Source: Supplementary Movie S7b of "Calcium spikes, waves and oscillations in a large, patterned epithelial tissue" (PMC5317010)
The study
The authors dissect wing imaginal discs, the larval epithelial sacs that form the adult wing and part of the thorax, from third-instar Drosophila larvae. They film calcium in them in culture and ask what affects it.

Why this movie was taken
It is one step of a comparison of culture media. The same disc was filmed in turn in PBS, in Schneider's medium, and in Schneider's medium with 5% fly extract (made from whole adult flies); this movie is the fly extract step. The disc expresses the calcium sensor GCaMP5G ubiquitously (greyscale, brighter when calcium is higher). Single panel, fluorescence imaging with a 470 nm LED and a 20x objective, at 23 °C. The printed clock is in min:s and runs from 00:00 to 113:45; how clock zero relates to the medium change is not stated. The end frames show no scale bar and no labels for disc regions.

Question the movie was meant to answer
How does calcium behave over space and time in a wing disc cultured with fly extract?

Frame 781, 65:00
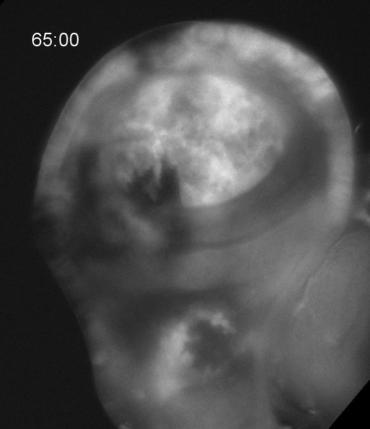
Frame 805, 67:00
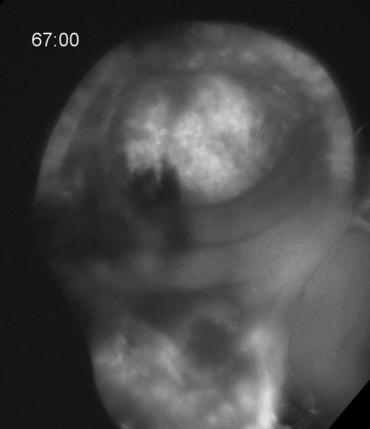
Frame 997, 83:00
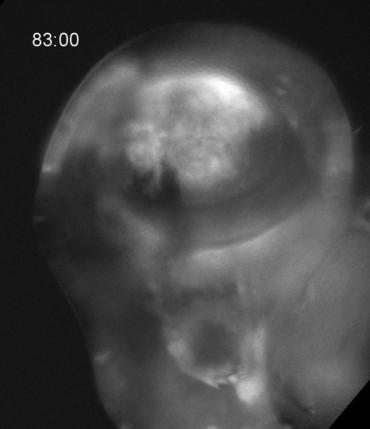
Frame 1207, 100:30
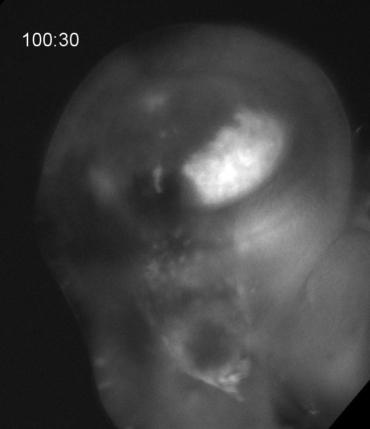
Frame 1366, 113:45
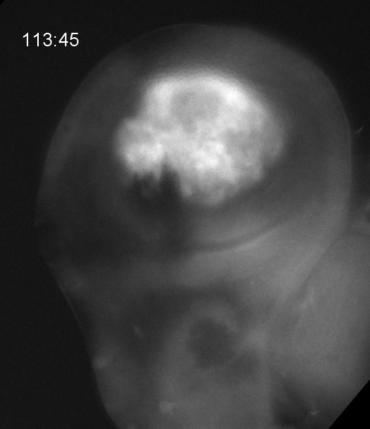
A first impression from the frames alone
Pouch cells switch in steps from tonic central activity with a cycling rim to all-or-none, pouch-wide firing and silence. Frames and kymograph: from 58:00 to about 83:00 the pouch centre stays raised while only the rim cycles. The part still raised at quiet phases then shrinks (about half at 67:00, a quarter at 74:30, a fifth at 85:00, almost none at 91:30). Afterwards the pouch alternates between strong near-complete firing and silence at constant medium. This looks like an excitable medium crossing from an oscillatory, partly desynchronised regime to a relaxation-spike regime. Inference: falling agonist or IP3 drive (degradation or receptor desensitisation), fuller stores, or stronger coupling could each do this. Other discs reportedly move from waves to fluttering with stronger stimulation, so this would be the reverse path, travelled spontaneously within one disc.

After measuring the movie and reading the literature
Delayed onset of calcium waves, already plotted
In this fly wing disc the future wing blade stays high in calcium for over an hour and then gives way to sweeping calcium waves with quiet gaps, which is the delayed wave onset the authors already describe and appear to plot for this same disc.

Not tested anywhere in these data: what causes the switch. No movie changes dose, IP3, stores or coupling while it happens.

Fly extract drives calcium release in wing disc cells. The reader saw a steadily bright pouch give way to strong firing separated by silence. That change is real in this disc. Silence is complete at 4 of 4 troughs after 91 min and at none of 5 before; the share of pixels that never go dark falls from 31% to zero by 79 min. The route is less tidy than stated: trough area rebounds from 0.18 to 0.39 at 80:15, and intermediate sizes depend on threshold. The late events are waves, not all-or-none firing: in 4 of 4 the front needs 75-150 s to cross the pouch.

The display jump at frame 682/685 precedes the sequence. Its two sides correlate less well than neighbouring frames (0.89 against 0.97), so I do not use my joined trace as proof of continuity; the published raw trace has no jump there. Late peaks clip, so only troughs and timing are trusted.

One of three other extract movies repeats the sequence: in S10 the floor falls from 90 to 42 and silent gaps begin near 56 min. S8 and S9 do not show it before drug, perhaps because they begin later. Schneider's medium alone shows local spikes only.

The authors report this. They describe a uniform rise, a delay, patches falling to baseline, oscillation between both levels and growing coordination (Fig. 4). Fig. S5A'', 'another example of the delay', resembles this disc and its time course. Fig. 2D' begins at 4,800 s for that stated reason, and its peaks agree with mine within about 35 s by eye.

The reader's reverse-dose idea is plausible: extract dose orders spikes, waves and fluttering (PMC8601605). Timing is mixed. Pouch intervals here show no trend, but stalk intervals lengthen, S10 goes from about 3-4 to 6 min, and one published trace lengthens. This neither proves nor excludes falling drive; coupling, stores and receptor inactivation remain open.

What remains unreported is a possible inward order of loss. In this disc, rim pixels go dark at about 60 min and central ones at 84 min at the 40% threshold, but at 55% the gap is about 4 min. S10 agrees only at 25%. The paper's model expects random positions (Fig. S6). I give this 8%.

Verdict: real, already in the source paper, low interest.

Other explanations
1. Waning agonist drive or receptor desensitisation, the dose series run backwards (about 45% as main driver). For: extract dose orders spikes, transients, waves, fluttering (PMC8601605); slow sag; S10 pouch intervals go from 2.7-4.3 min to about 6 min; stalk intervals lengthen; Fig. S5B'' intervals rise from roughly 300 to 500 s. Against: pouch peak interval here shows no trend; no fresh-extract test. I withdraw my earlier use of the steady period as strong evidence against this.
2. Growing coordination of cells already cycling out of step (about 30%). For: synchrony rises; authors report it and note their resolution gives only averages. Against: coupling was not measured, and synchrony rises whenever all pixels share one large wave.
3. Slow change of stores, calcium entry or IP3-receptor inactivation (about 20%). Untested.
4. Focus, exposure, display or bleaching artefact (under 5%). Against: display join is before the sequence; Fig. S5A'' crosses that time without a jump; registration stable; bleaching cannot give bright later peaks. A sharpness index varied 0.83-1.31 without a lasting change, a weak test.
5. Simultaneous all-or-none firing: rejected in 4 of 4 events.

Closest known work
PMC5317010 (source, opened): nearest known result, same phenomenon and apparently same disc. Left as new: only a possible inward order of loss. PMC8601605 (opened, passages): extract dose orders spikes, transients, waves, fluttering, with PLC/gap-junction model; compares doses, whereas this is one disc over time; no reverse path in time found in the passages read. PMC4980486 (opened, passages): slow IP3R- and Inx2-dependent waves in discs in 5% extract; no tonic first phase found in the passages read.

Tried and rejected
Checks used 15 s per frame; the clock shows 5 s, so their times are three times too large (frame numbers stand); redone in a check. First pouch mask included hinge; redone with tight mask.

Results against my own first reading: inward order depends on threshold and is not robust in S10 (rho 0.27/0.45, -0.08/0.22, -0.32/-0.09 at 25, 40, 55% with two masks; oval mask 0.04, -0.07, -0.42). 'Period unchanged throughout' was too broad: pouch only; stalk and S10 intervals lengthen. 'Trace crosses the join smoothly' holds for the published raw trace, not independently for my rescaled one. S10 synchrony is not a clean rise (0.36, 0.20, 0.42, 0.42, 0.26, 0.25, 0.30, 0.65, 0.49, 0.43). S8 and S9 do not repeat the sequence.

Not runnable: fresh extract at 90 min, dose steps, IP3 sensor.

